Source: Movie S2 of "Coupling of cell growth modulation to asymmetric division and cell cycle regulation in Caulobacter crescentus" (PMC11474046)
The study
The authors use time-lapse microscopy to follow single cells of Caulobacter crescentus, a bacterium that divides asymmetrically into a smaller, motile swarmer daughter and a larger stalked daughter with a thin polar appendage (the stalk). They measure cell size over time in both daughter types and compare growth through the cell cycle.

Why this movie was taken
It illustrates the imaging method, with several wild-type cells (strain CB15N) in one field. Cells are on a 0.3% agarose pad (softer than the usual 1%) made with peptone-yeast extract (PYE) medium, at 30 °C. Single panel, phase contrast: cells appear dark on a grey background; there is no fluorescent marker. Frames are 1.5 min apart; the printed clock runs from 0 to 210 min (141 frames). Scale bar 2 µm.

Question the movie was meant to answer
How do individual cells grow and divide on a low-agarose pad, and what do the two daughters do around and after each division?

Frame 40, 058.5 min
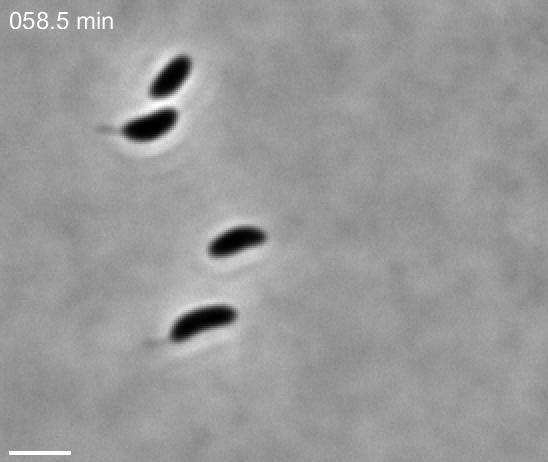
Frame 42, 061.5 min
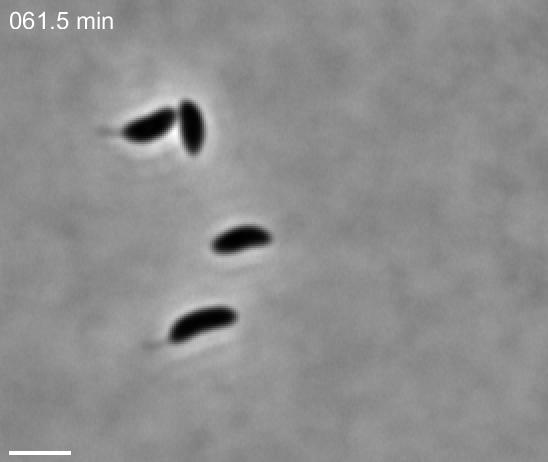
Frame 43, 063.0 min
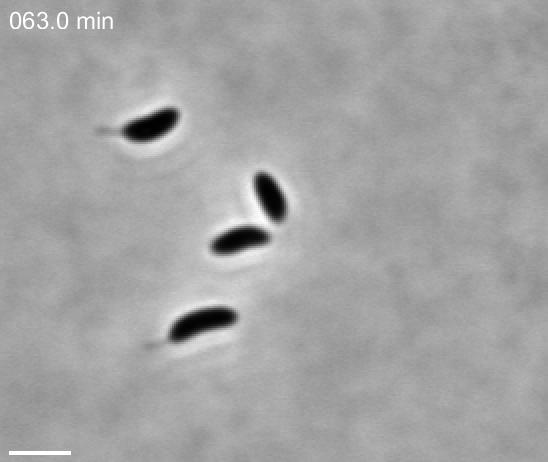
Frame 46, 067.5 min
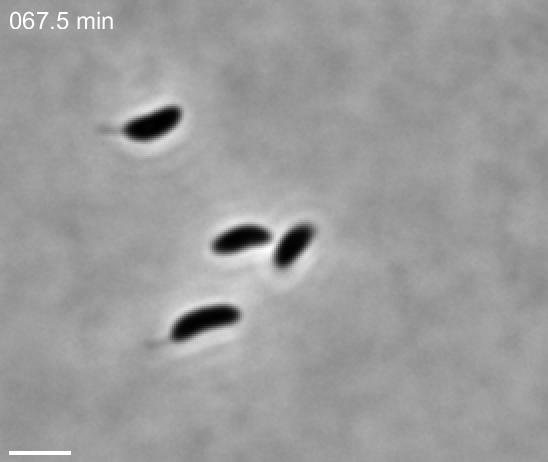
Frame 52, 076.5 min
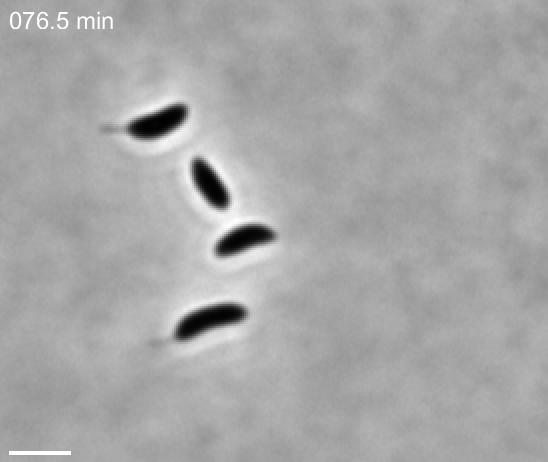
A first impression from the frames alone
A slow swarmer growth phase outlasts stalk appearance and ends near waist formation. Seen: swarmers elongate at about 6-8 nm/min while siblings elongate at 13-14. Stalks are visible by about 91.5 and 105-109.5 min, but the rate doubles only after about 130 min, as waists approach. Known: swarmers shift from dispersed to midcell wall synthesis after differentiation. Inference: the rate change may follow the midcell machinery rather than loss of motility or stalk building. Rolling of curved cells affects early swarmer length most, but both swarmers were nearly still through most of the slow phase.

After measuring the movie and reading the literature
Young swarmers grow slowly, then gradually catch up
In three of three trackable wild-type newborn motile Caulobacter cells, growth was slow at first and sped up 5 to 30 minutes after the stalk appeared and before a clear waist; the slowdown and recovery are the source paper's own main result, and the apparent late doubling in length is partly an effect of the cell pinching in two.

Caulobacter division yields a motile swarmer, which must differentiate before replicating its DNA, and a stalked cell that starts almost at once. The first reader saw both Movie S2 swarmers lengthen at about half their siblings' rate, grow stalks while still slow, and double their length growth only as waists approached, and suggested that midcell wall machinery ends the slow phase.

What counts against it comes first. The doubling is in length; in area the rise is only 1.25-1.4 fold (2 of 2 Movie S2 swarmers). In volume, 1 of 2 fits a single constant rate. The change is smooth, not a switch. Nothing in these movies labels midcell synthesis, so the proposed cause is untested.

What is seen is a slow phase with recovery before the waist. Using only frames before a 0.03 µm waist, area growth accelerates in 3 of 3 trackable wild-type swarmers, two in Movie S2 and one in Movie S1. Over whole traces the Movie S1 case is weak. Movie S2's two siblings keep a steady area rate in the same frames, so drift or focus is unlikely.

Length exaggerates the late part. Stalked sibling A's relative length rate climbs from 0.52 to 0.78 %/min as it pinches, while its area rate stays at 0.52-0.58. Pinching geometry therefore probably contributes to the swarmers' doubling as well.

On timing, the area break follows the stalk's half-rise by 30 and 18 min in Movie S2 and by 5-8 min in Movie S1, and leads the 0.03 µm waist by 17-24 min. The claim that slow growth outlasts stalk appearance thus holds in area in 3 of 3, but by very different margins, and in length it is unresolved in Movie S1. "Ends near waist formation" holds only loosely, and cutting the fits at the waist favours it. Movie S3 cannot help, because both its siblings slow together.

The paper already plots the phenomenon. Swarmer area growth reaches a minimum near 0.28 of the cycle and recovers to about 0.65 (Fig. 1E), gradually after G1/S (Fig. 2B); on the cytokinesis clock it stays low to about 0.5 (Fig. 4C), also on 1% agarose (Fig. S4C). Only the alignment to stalk and waist is absent.

FtsZ-dependent midcell elongation before constriction is established (PMC8429850), so the reader's idea is reasonable. But G1 exit, midcell synthesis and waist follow one another, and three unlabelled cells cannot separate them. The observation is partly confirmed, mostly known, and of low further interest.

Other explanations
A. Midcell wall-synthesis machinery ends the slow phase (reader's inference): about 20%, untested. For: pre-waist area breaks lead the 0.03 µm waist by a fairly constant 17-24 min in 3 of 3, whereas lag after the stalk varies from 5 to 30 min; FtsZ-dependent medial elongation begins before constriction (PMC8429850). Against: fits were cut at the waist, which favours this result; full-window area breaks lead by 12-26 min and are less regular; no midcell label; 1 of 1 testable stalked sibling does not accelerate before its waist.
B. Recovery tied to differentiation or stalk appearance: about 25% as a correlate. For: Movie S1, lag only 5-8 min in area and not resolved in length. Against: lag 18-30 min in the 2 Movie S2 swarmers.
C. Constant relative growth, all change from shape: about 10%. For: swarmer B volume. Against: swarmer A volume (0.44 to 0.56 %/min) and pre-waist area in 3 of 3.
D. Rolling or tilt of swarmers: about 5% for the fitted window. It corrupts earlier frames (area 0.90 µm² at 66 min in swarmer B), so fits start at 84 min in Movie S2; the true start of the slow phase is unmeasured.
E. Drift, focus, bleaching: unlikely in Movie S2, since siblings differ in the same frames; cannot be excluded in Movie S3.

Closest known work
Nearest: PMC11474046 (source, opened): same slow phase and gradual recovery in area, 90-353 swarmers by analysis. Left over: timing against stalk appearance and waist, in 3 cells.
PMC8429850 (opened): FtsZ-dependent, MreB/PBP2-independent midcell elongation before constriction in synchronised swarmers; in the parts read, snapshots of wall label, not single-cell growth rates.
PMC11134071 (opened): microfluidic stalked cells; restates an earlier crossover from lateral to septal growth at about 0.63 of the cycle. Similar timing idea, not swarmers. The original crossover paper was searched for and not found in the open set.
PMC5760450 (opened): synchronised swarmers on 1% agarose PYE, elongation measured before and during constriction (28.2 nm/min during, wild type); no stalk timing in the passages read.
PMC4894450 (opened): stalked cells; length exponential, constriction governed by the same time constant.
PMC11996336 (abstract only): Caulobacter elongation rates rise through the cycle.

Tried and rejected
First-pass volume and waist: width clipped at 0.43 µm. Threshold 60: pinched cells split late and the fit chases that artefact. Swarmer frames before 84 min in Movie S2: motion and tilt. Movie S3 as a replication-marked test: both siblings slow together. Movie S3 stalk onset: neighbouring cell dominates the signal. A sharp switch: a smooth rise fits as well in the 2 Movie S2 swarmers. My earlier statement that Movie S1 recovery coincides with the stalk was narrowed: in area it lags by 5-8 min, in length it is not resolved. Pre-waist test for the two Movie S2 stalked siblings: too few clean frames.

